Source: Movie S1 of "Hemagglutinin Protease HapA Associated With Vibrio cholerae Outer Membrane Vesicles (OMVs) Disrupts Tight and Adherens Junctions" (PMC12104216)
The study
The authors isolate outer membrane vesicles (OMVs), small membrane particles released by the bacterium V. cholerae, add them to human intestinal epithelial cells, spheroids and organoids, and test how they interact with the cells and what the protease HapA associated with them does.

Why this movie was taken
It is part of the tests of which routes OMVs use to enter cells. Living HCT8 cells (human colon cancer line) were transfected with GFP-Cav1 (green, caveolin-1) and given OMVs labelled with the lipophilic membrane dye PKH26 (red, 20 µg/mL). Nuclei are stained with Hoechst 33342 (blue). Where red and green overlap, the merge looks yellow or orange. Single-panel confocal time-lapse, begun about 4 h after OMVs were added; 21 frames over about 10 min by the printed clock, so about 30 s apart (the stated 2 fps appears to be playback speed). Scale bar 20 µm.

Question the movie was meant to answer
Where are the OMVs relative to the caveolin-1 signal in living cells, and what do the two signals do over time?

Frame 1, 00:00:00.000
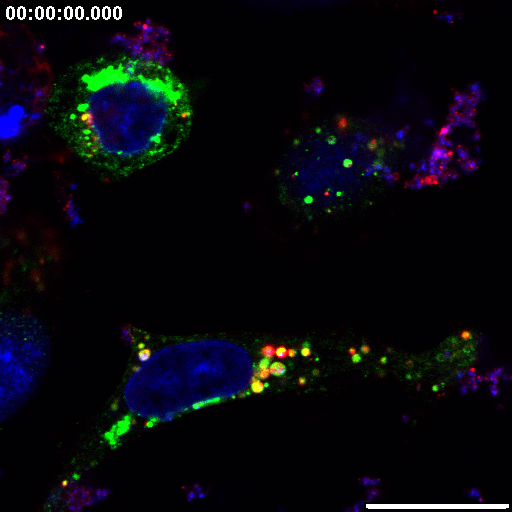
Caveolin-1 is a membrane-inserted scaffold protein that, with cavins, shapes caveolae, flask-like plasma-membrane pits roughly 60-80 nm wide that can bud inward. V. cholerae OMVs average about 100-130 nm, and inhibitor tests in other intestinal lines point to caveolin-dependent uptake [PMC8262896]; this movie tests whether PKH26-labelled OMV material and GFP-Cav1 share compartments and travel together.

About 4 h after addition, uptake is already well advanced. The elongated cell holds PKH26 in round compartments crowded at one end of its nucleus and scattered along its process, and many also carry GFP-Cav1. The largest, about 2 µm across, carries GFP-Cav1 throughout and out to its edge, with mottled PKH26 more centrally. That is far too large for a caveola and suggests an endosome or lysosome holding cargo from many OMVs. Other compartments are mainly PKH26 or mainly GFP-Cav1, so the association is partial. The rounded cell keeps most GFP-Cav1 in a dense mass beside its nucleus, probably a Golgi or overexpression pool: Cav1-GFP gathers near the nucleus in other cells too [PMC4440517].

Outside the cells lie PKH26 clumps that also take Hoechst, perhaps aggregated OMVs with DNA, or cell debris. Overlap alone cannot prove caveolar entry: caveolin-1 is known to reach endolysosomes for degradation, and PKH26 can transfer to host membranes or form dye particles that cells take up [PMC12087298].

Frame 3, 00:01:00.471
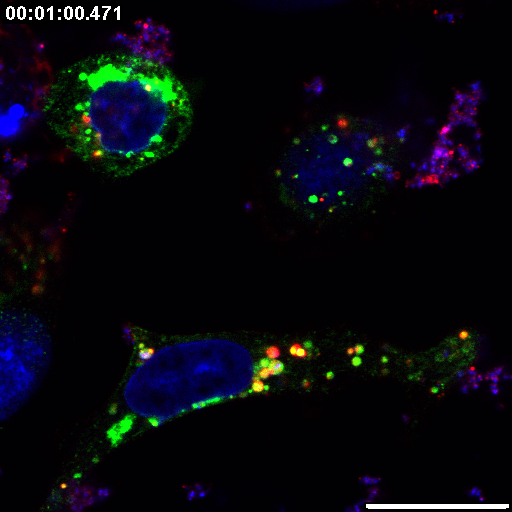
The cells are moving OMV-loaded compartments around inside themselves, and PKH26 and GFP-Cav1 often stay together as they move. In the elongated cell, two bright double-positive compartments that began about 3 µm apart now touch. Mostly in the last 30 s, the one nearer the nucleus seems to have shifted about 2 µm outward along the process, although identities are uncertain in this crowded row at 30 s sampling. The nucleus barely moves, so this is organelle traffic, probably stop-and-go transport by motors on microtubules. Both compartments remain distinct: this is contact, not demonstrated fusion. The large mottled body stays near the nucleus, now pressed against its neighbours.

In the rounded cell, a double-positive spot appears within the GFP-Cav1 mass by 30 s and persists, while a pair beside the nucleus becomes mainly PKH26. Arrival and separation are possible, but so is movement through the optical section.

Shared movement strengthens the case for shared compartments, but it shows trafficking after uptake, not entry through caveolae.

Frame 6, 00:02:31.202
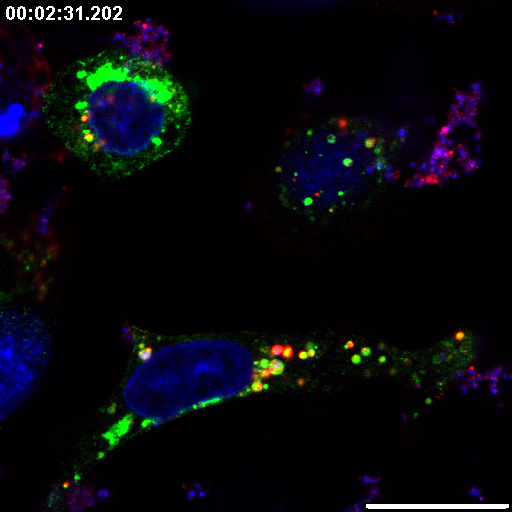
The elongated cell's compartments meet and part without merging. The two that touched at 1:00 lie about 2 µm apart by 1:40 and stay so: the outer barely moves while the inner, if identities hold, retreats about 1 µm to rest beside a PKH26-rich neighbour. This fits transient docking or crowding and back-and-forth transport, probably by opposing microtubule motors. PKH26 and GFP-Cav1 still coexist in both. Farther out, a PKH26-rich compartment and its GFP-Cav1-rich neighbour also separate, so adjacency alone does not mean a shared compartment.

The large mottled body stays beside the nucleus, its interior holding PKH26 and a few small Hoechst-positive dots, like the extracellular clumps. That favours swallowed material over dye transfer alone, although Hoechst, a weak base, can also collect in acidic organelles.

In the rounded cell, the spot within the GFP-Cav1 mass dims, so its earlier persistence was temporary; double-positive spots now flank the nucleus elsewhere. At 1:40 one double-positive spot shows at the cell margin for a single frame. It is well placed for an entry event, but a vesicle crossing the optical section would look the same.

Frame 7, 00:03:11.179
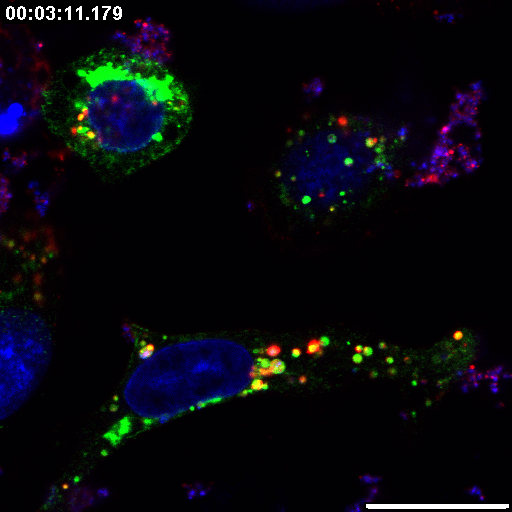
The elongated cell sends one OMV-loaded compartment outward while others nearby hardly move or drift back, so transport is regulated compartment by compartment rather than by bulk flow. The inner double-positive compartment, with its PKH26-rich edge, appears to leave its PKH26-rich neighbour, travel about 3.5 µm along the process and pass the outer one, which slips about 1 µm toward the nucleus. Their distinct PKH26/GFP-Cav1 mixtures support this reading, although an exchange of identities remains possible. The average, about 0.1 µm/s, is slower than typical kinesin runs, consistent with a short run plus pauses. It now overlaps or abuts GFP-Cav1-rich compartments, without demonstrated fusion.

Farther out, a PKH26-rich compartment moves about 1.5 µm to press between two GFP-Cav1-rich ones, leaving a tiny GFP-Cav1 spot behind: another contact that could be mistaken for colocalization.

The large mottled body stays beside the nucleus. In the rounded cell, several double-positive spots now cluster along one side of the nucleus, while the main GFP-Cav1 mass still holds little PKH26.

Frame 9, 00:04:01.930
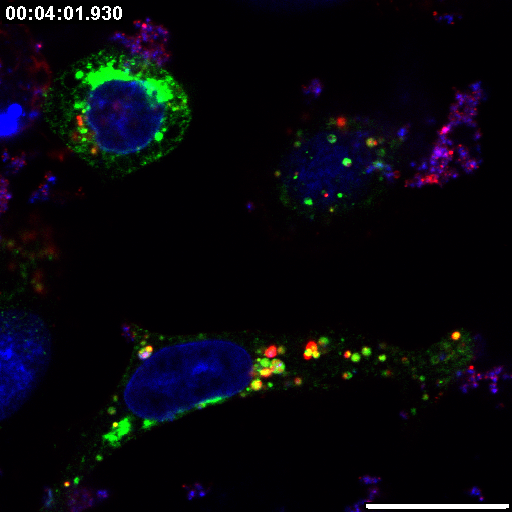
The elongated cell brings compartments together in one place while pulling others apart, with most of the movement in the first 20 s. The strongly GFP-Cav1-positive compartment left behind at 3:11, which also holds PKH26, moves about 1.5 µm outward, then stops. The PKH26-rich one ahead of it shifts outward and then back about 1 µm, so the two meet again. By 4:01 a curve of PKH26 about 2.5 µm long seems to bend around two GFP-Cav1-rich bodies, but it resolves into three round bodies in contact. The inner one's PKH26 lies about 0.4 µm to one side of its GFP-Cav1, which could be movement between channel scans. Crowding or docking therefore explains the shape without tubulation, and content mixing is not shown.

Farther out, the PKH26-rich compartment pulls about 1.5 µm away from one GFP-Cav1-rich neighbour, so that contact was temporary, but pauses close to the second. On the other side of the nucleus, a double-positive spot appears at the GFP-Cav1 patch and stays.

In the rounded cell, the double-positive cluster breaks up into mostly separate PKH26 and GFP-Cav1 spots; focus drift could contribute. The association is dynamic and partial, still after uptake.

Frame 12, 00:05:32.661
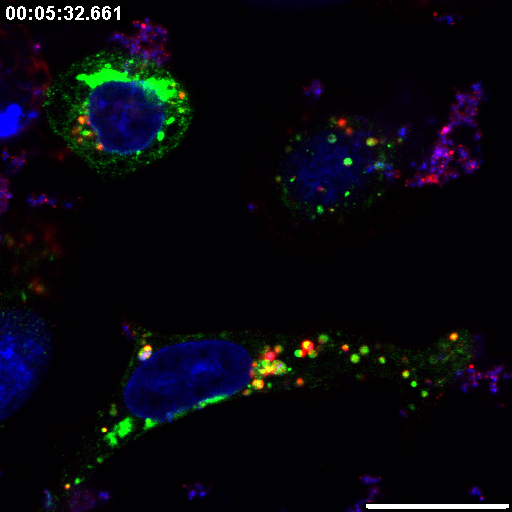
The elongated cell takes apart the crowd of 4:01 and begins to rebuild it, so those contacts were reversible. By 4:41 the three bodies are separate and round, the inner double-positive one about 2 µm from the PKH26-rich one. Both partners stay visible outside the PKH26-rich body through 5:32, so there is no need to suppose that either fused with it or was enclosed. The PKH26-rich body also shows GFP-Cav1 of its own, as a patch that changes position from frame to frame: a membrane domain, or another body above or below. At 5:32 the inner body seems caught heading outward. Its two signals coincided 30 s earlier; now its PKH26 touches the PKH26-rich body about 0.6 µm ahead of its GFP-Cav1, probably because it moved between channel scans.

Across the nucleus, the double-positive spot at the GFP-Cav1 patch appears to move about 3.5 µm outward by 5:02, again with PKH26 ahead at 4:41, then returns roughly 2 µm. Its signals coincide when it slows, consistent with bidirectional motor transport of a shared compartment. The large mottled body stays put.

In the rounded cell, double-positive spots regroup beside the nucleus, and another appears at the GFP-Cav1 mass's edge by 4:41 and persists, though focus may contribute.

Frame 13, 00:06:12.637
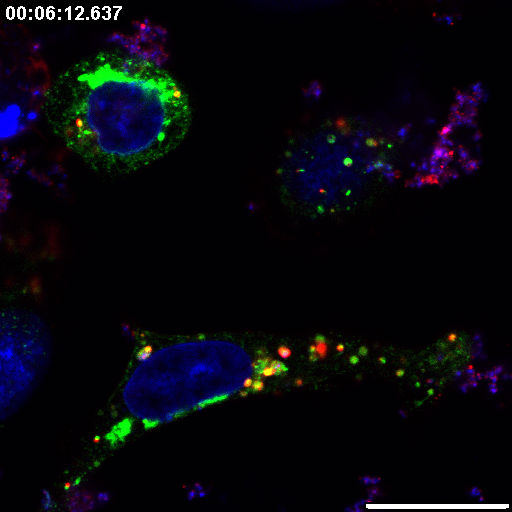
The elongated cell spreads its crowded compartments outward again, and its PKH26-rich cargo looks less tied to GFP-Cav1. A PKH26-rich body now stands alone outside the perinuclear cluster; its strong Hoechst matches the body that lay in that cluster at 5:32, so it most likely moved about 2 µm outward in 40 s. The other PKH26-rich body also moves about 2 µm and lies among GFP-Cav1-rich neighbours, its own GFP-Cav1 patch no longer clear. Separation is possible, but all signals dim here. The double-positive body heading outward at 5:32 can no longer be followed. Several bodies farther out barely move, so transport stays selective.

In the process across the nucleus, two mixed spots show split signals at once, in opposite directions: PKH26 lies about 0.3 µm outward of GFP-Cav1 in the inner spot and nucleusward in the outer one. A fixed channel misalignment would shift both the same way, so each probably moved between channel scans. The inner spot, probably the one seen returning, now lies about 1.5 µm farther out. Near the far end of the other process, a GFP-Cav1 spot trails a thin line about 2-3 µm long, perhaps a membrane tubule or retraction fibre.

The rounded cell's regrouped spots mostly fade, leaving one bright beside the nucleus and one at the GFP-Cav1 mass's edge. Spots in the faint third cell dim too, so focus drift may contribute.

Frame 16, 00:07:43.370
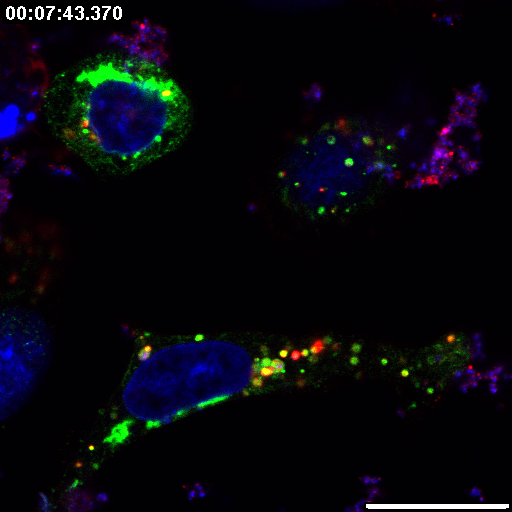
The elongated cell shuttles its compartments back and forth, carrying both signals together. In the process across the nucleus, the inner mixed spot runs about 4 µm outward by 6:33 while the outer moves inward. At 6:33 PKH26 leads GFP-Cav1 by about 0.4-0.6 µm in each, roughly along its own direction of travel; at 7:03, about 1 µm apart, each spot's signals coincide. Both then move nucleusward, unless they exchanged identities. This is what channel-by-channel scanning of shared compartments in motion would produce, and it supports bidirectional motor transport.

On the other side, the isolated PKH26-rich body returns against the large mottled compartment by 7:03, then probably moves about 2 µm out, now flanked by double-positive bodies: contact without mixing. The GFP-Cav1 tip of that cluster resolves into two small spots, and one creeps outward about 2 µm, taking a faint PKH26 signal with it. It could be a budding carrier with little cargo, or a separate vesicle.

In the rounded cell, the spot at the GFP-Cav1 mass fades, then reappears; focus could contribute. At 6:33 a split PKH26/GFP-Cav1 spot lies near the cell margin for one frame, too briefly to tell entry from passing traffic. At 7:03 a bright PKH26 particle without Hoechst, probably floating, appears outside the third cell.

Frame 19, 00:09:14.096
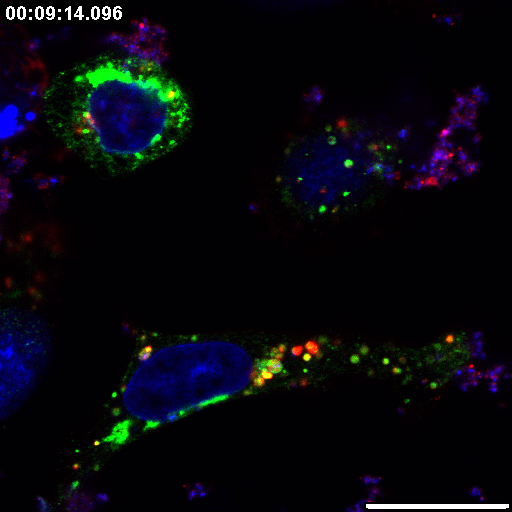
The elongated cell keeps its PKH26-rich compartments meeting without merging. Two in the outer cluster, about 3 µm apart at 7:43, touch by 8:34 and then separate to about 2 µm, one moving back toward the nucleus: reversible docking or crowding. A compact body beside them retains both signals. The double-positive body nearer the nucleus holds still until 8:34, then fades or leaves focus.

Across the nucleus, the inner mixed spot probably makes a round trip. By 8:34 it is missing from its place, and a split spot sits about 5 µm nearer the nucleus, its PKH26 about 0.5 µm ahead of its GFP-Cav1 in the nucleusward direction. By 9:14 a compact double-positive spot is back near the starting point. Bidirectional motor transport, caught in motion between channel scans, would explain this, but these could be different spots. The outer mixed spot hardly moves and keeps both signals.

In the rounded cell, the double-positive spot at the GFP-Cav1 mass now persists throughout. On the nucleus's other side, a PKH26 spot moves about 1 µm to abut a GFP-Cav1 body: contact, not proven sharing. Coarser peripheral GFP-Cav1 puncta may partly reflect focus drift. Outside the cells, a PKH26 particle without Hoechst shows for one frame at 8:03, so not all PKH26 here travels with Hoechst.

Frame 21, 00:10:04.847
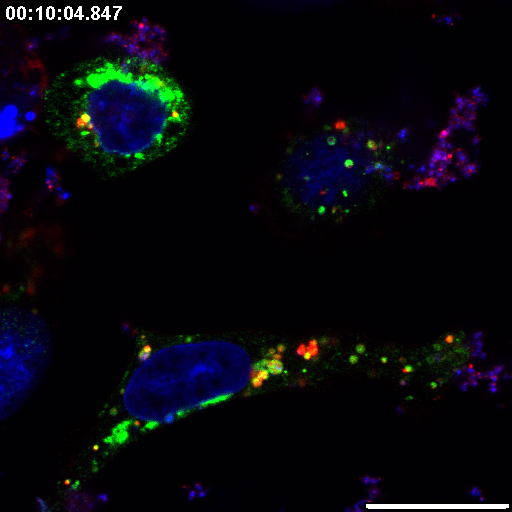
The elongated cell ends the movie still moving OMV cargo compartment by compartment. Across the nucleus, the outer mixed spot travels about 2.5 µm toward the process tip by 10:04, while the inner double-positive spot barely moves. At 9:34 the moving spot's PKH26 lies about 0.5 µm ahead of its GFP-Cav1, while the still spot's signals coincide, as expected for shared compartments scanned one channel at a time. On the other side, a double-positive body moves about 1.5 µm outward, mostly after 9:34, and its signals now sit side by side, but with PKH26 on the trailing side: either it had just turned back, or these are abutting organelles. The two PKH26-rich bodies pull together again, pressing against the double-positive body without visible mixing.

In the rounded cell, the double-positive spot probably leaves the GFP-Cav1 mass by 9:34, moving about 2 µm along the nucleus, though it could be a different spot. Across the nucleus, another brightens beside PKH26-rich material.

Outside, one PKH26/Hoechst clump shifts and reorients, probably drifting while loosely attached, so material remains uninternalized. OMV cargo and caveolin-1 share some compartments, but the movie never shows caveolar entry.

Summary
By about 4 h, HCT8 cells have already taken PKH26-labelled OMV material into round compartments, many also carrying GFP-Cav1. At 0:00 the elongated cell crowds these beside its nucleus and along its processes. A roughly 2 µm compartment, with GFP-Cav1 throughout and mottled PKH26 more centrally, persists there to 10:04; its size suggests an endosome or lysosome, not a caveola. Over ten minutes the cell moves compartments individually, by up to about 5 µm and in both directions, probably with microtubule motors. Several meet and part: one double-positive compartment appears to leave a PKH26-rich neighbour and pass another by 3:11, three bodies crowd together at 4:01 and are apart by 4:41, and two PKH26-rich bodies separate by 9:14 and meet again by 10:04, without demonstrated fusion. Across the nucleus, mixed spots shuttle along the process from about 4:41. The rounded cell keeps a dense, mostly PKH26-poor GFP-Cav1 mass, while its double-positive spots come and go, partly perhaps through focus changes. PKH26 clumps remain outside the cells.

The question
Partly answered. PKH26 lies inside the cells in three relations to GFP-Cav1: together in some compartments, beside it in others, and largely apart in the rest. The frames at 0:00 and 10:04 show this mixture. The best evidence for shared compartments is in the elongated cell's process (5:02-10:04). Spots that pause keep both signals in one place. Spots caught moving show PKH26 about 0.3-0.6 µm ahead of GFP-Cav1, roughly along their travel and in opposite directions in the same frame at 6:12 and 6:33. One compartment scanned channel by channel would do this; fixed misalignment would not. Sampling every 30 s still leaves some identities uncertain, and contacts such as that at 4:01 warn that adjacency can resemble colocalization. Overlap in the crowded cluster does not rise; it slips slightly while both signals dim, which focus or bleaching could explain. No OMV is seen entering from the surface: single-frame spots near the rounded cell's margin (1:40, 6:33) are too brief to show it. Earlier work found uptake of V. cholerae OMVs reduced by nystatin and dynasore in other intestinal lines [PMC8262896], but this movie leaves caveolar uptake untested: caveolin-1 could join later, or accumulate in endosomes through overexpression.

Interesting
First, extracellular PKH26 clumps and the large mottled compartment both contain Hoechst. Cells may have internalized DNA-bearing OMV aggregates; OMVs of other Gram-negative bacteria carry DNA mostly on their surface [PMC5539193]. The shared signal is clear; the DNA explanation is only moderately likely, since clumps may include cell debris and acidic organelles can trap Hoechst. Free PKH26 particles at 7:03 and 8:03 lack Hoechst, so the two signals need not travel together. DNase-treated OMVs, a dye-only control and a pH-neutralizing drug would test it.

Second, PKH26-rich compartments repeatedly touch neighbours while their signals remain distinct, especially at 4:01-5:32 and 7:43-10:04. This could be reversible docking or brief fusion, or just crowding; movement between channel scans can also mimic bent or split organelles. I am confident of the repeated apparent contacts, not their mechanism. Simultaneous two-channel, faster volumetric imaging with a content-mixing probe would distinguish these.

Third, two GFP-Cav1-rich compartments midway along the elongated cell's process shift only slightly from 2:31 to 10:04 while others travel micrometres. They may be tethered or lack active motors. Low mobility is fairly clear, though sparse sampling could hide returns. Faster tracking with microtubule and lysosome markers, plus nocodazole, would test this.

